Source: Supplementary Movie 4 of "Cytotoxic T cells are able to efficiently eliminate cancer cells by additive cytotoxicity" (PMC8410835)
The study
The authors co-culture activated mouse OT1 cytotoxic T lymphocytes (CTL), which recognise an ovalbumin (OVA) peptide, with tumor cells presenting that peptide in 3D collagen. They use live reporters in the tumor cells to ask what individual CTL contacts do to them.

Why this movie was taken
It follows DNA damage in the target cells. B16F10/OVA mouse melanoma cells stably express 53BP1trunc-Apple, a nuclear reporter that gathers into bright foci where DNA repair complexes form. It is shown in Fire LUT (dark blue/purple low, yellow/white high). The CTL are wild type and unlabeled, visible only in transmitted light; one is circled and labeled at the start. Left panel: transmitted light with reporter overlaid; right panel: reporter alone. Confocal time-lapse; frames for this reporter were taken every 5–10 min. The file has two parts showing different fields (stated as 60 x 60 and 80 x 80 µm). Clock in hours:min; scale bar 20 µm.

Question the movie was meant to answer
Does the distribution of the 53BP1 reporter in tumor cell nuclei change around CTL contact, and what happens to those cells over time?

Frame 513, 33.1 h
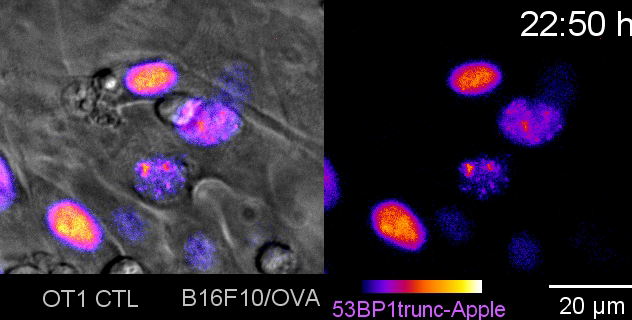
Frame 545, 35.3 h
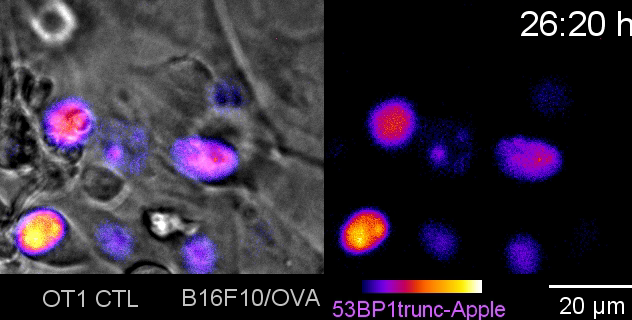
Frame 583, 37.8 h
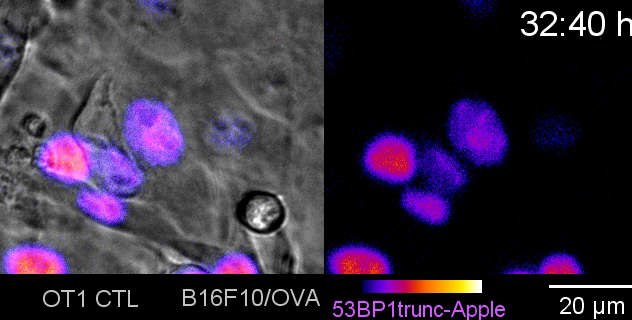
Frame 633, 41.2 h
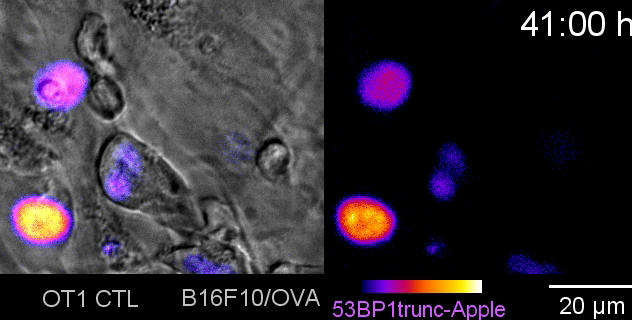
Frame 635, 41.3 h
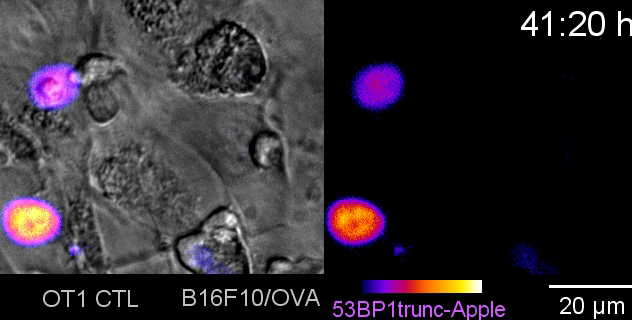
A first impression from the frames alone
Cell 2's nucleoplasmic reporter nearly empties while foci remain, then the pool returns as the nucleus shrinks and the foci vanish for a time. Seen: at 26:20-29:40 cell 2 has a wide, very dim nucleus with two spots. By 32:20-32:40 the nucleus is smaller with more diffuse signal and no clear foci, and weak spots are back by 35:40. Established: simple repair returns reporter to the pool but does not predict an earlier emptying. Inference: reversible nuclear swelling then contraction, a leak that reseals, or sequestration followed by release could each fit. Late crowding is a further alternative: the bright neighbour, cell 1 and the daughter nucleus press around cell 2 at 32:20-32:40, so their out-of-focus light could raise its apparent diffuse signal.

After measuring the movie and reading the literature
Damaged nucleus dims when flat, brightens when compact
In one tumor cell attacked by killer T cells, the nucleus looks almost empty of its DNA-repair reporter while it is wide and refills when the cell pulls itself compact, with its bright spots fading about an hour later; nuclear shape seen through a single optical slice is the likeliest but untested cause.

The deciding tests cannot be run: this movie has no height, no volume and no inert nuclear marker. Movie 3, the only movie with a second nuclear marker, gave no consistent area-brightness relation in 8 tracked nuclei, over too small an area range to decide. What follows concerns 1 cell.

Cell 2 is a melanoma cell that gathers 53BP1 foci under T cell attack and later dies. The first reader's sequence is real. From 25:40 to 30:20 the nucleus covers about 192 um2 with nucleoplasm near index 5 while its main focus stays bright. By 30:40-31:00 it covers 129 um2 with nucleoplasm near 15, and at 35:40-37:00 it covers 108 um2 with nucleoplasm near 18.

Two details change the reading. The pool returns before bright neighbours crowd in, and their blur is about 1 unit within 10 px against 21-32 in cell 2, so blur fails. Foci are still clear at 31:00-31:20 and fade only from about 32:40, so the pool did not return because the foci dissolved.

What changes at the moment of return is the cell. In transmitted light it has no visible border until 30:20, then gathers into a compact body with a tail. The nucleus widens and dims again at 36:40-38:00, then narrows and brightens at 39:20. An area measure independent of brightness agrees: Spearman -0.80 over 32 clear, serially dependent frames. A fixed threshold did not show it, probably because blur widens bright nuclei. Two of three neighbour nuclei show inverse area and brightness too, but none dips in step with cell 2.

I favour a nucleus flattening and rounding with its cell, sampled by one optical slice, with foci holding part of a thin pool. Several measurements resist this. Brightness changes more steeply than area, summed signal falls by about half and only partly recovers, and at 39:20-40:00 the nucleus is narrow but rather dim. A local focus shift, volume change or partial leak could contribute. A round cell, probably a T cell, crosses onto cell 2 as it dims, but no cytoplasmic rise is visible, within the limit of the display floor.

The paper does not discuss pool size or nuclear shape for this reporter; its plotted example appears to be the neighbour. That 2D counts miss out-of-plane foci is already stated. What remains is a caution from one cell: focus contrast, and perhaps apparent resolution, can follow nuclear shape.

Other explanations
1. Leak and reseal after a CTL hit (about 14%). For: a round unlabelled cell, probably a CTL, moves across to cell 2 at 25:40-26:00 as the signal falls; summed signal falls; the paper shows NLS-GFP leaks recovering in a median 49 min. Against: the ring around cell 2 is 0.04-0.26 in 12 of 13 clear dim frames or better-masked equivalents (one crowded frame 0.71). A thin leak below the LUT floor is not excluded.
2. Focus or height shift of this cell alone (about 14%). For: summed signal is not conserved and the transmitted image changes at 25:40-26:20. Against: foci stay compact and bright in the dim phase.
3. True volume swelling then shrinkage (about 10%). Gives the same inverse relation; not separable here.
4. Sequestration then release alone (about 6%). Against: foci persist after the pool returns and summed signal drops.
5. Neighbour blur (1%). Against: halo profiles and return before crowding.

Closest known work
Nearest: PMC6986076 FocAn (opened passages) states that 2D foci counting neglects foci above and below the plane; same measurement concern, fixed cells and gamma-H2AX. What is left here is only one live-cell illustration in which the nucleoplasmic pool also varies with nuclear width. PMC8410835 (opened): same movie; reversible foci and NLS leaks, not pool or shape. PMC12910434 (opened passages): nuclei take flat-smooth or tall-wrinkled shapes at constant volume; endothelium, no repair reporter. PMC11201768 (opened passages): chromatin decondensation alters gamma-H2AX foci pattern; different cause. PMC5114580 (opened passages): impaired import moves 53BP1 to cytoplasm; no cytoplasmic rise seen here. PMC11403994 (opened passages): nuclear YAP concentration constant across cell sizes; a counter-example to simple dilution.

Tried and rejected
Neighbour blur: rejected. Global laser or focus change: rejected by neighbours except frame 585. First watershed masks at 579-595 spilled into neighbours and were replaced; with them area and mean correlated only -0.35 over all 36 frames. Fixed-threshold area showed no inverse relation; a brightness-independent area did. Movie 3 shape test: inconclusive. Automatic foci counts were noise-driven, so focus strength was used.

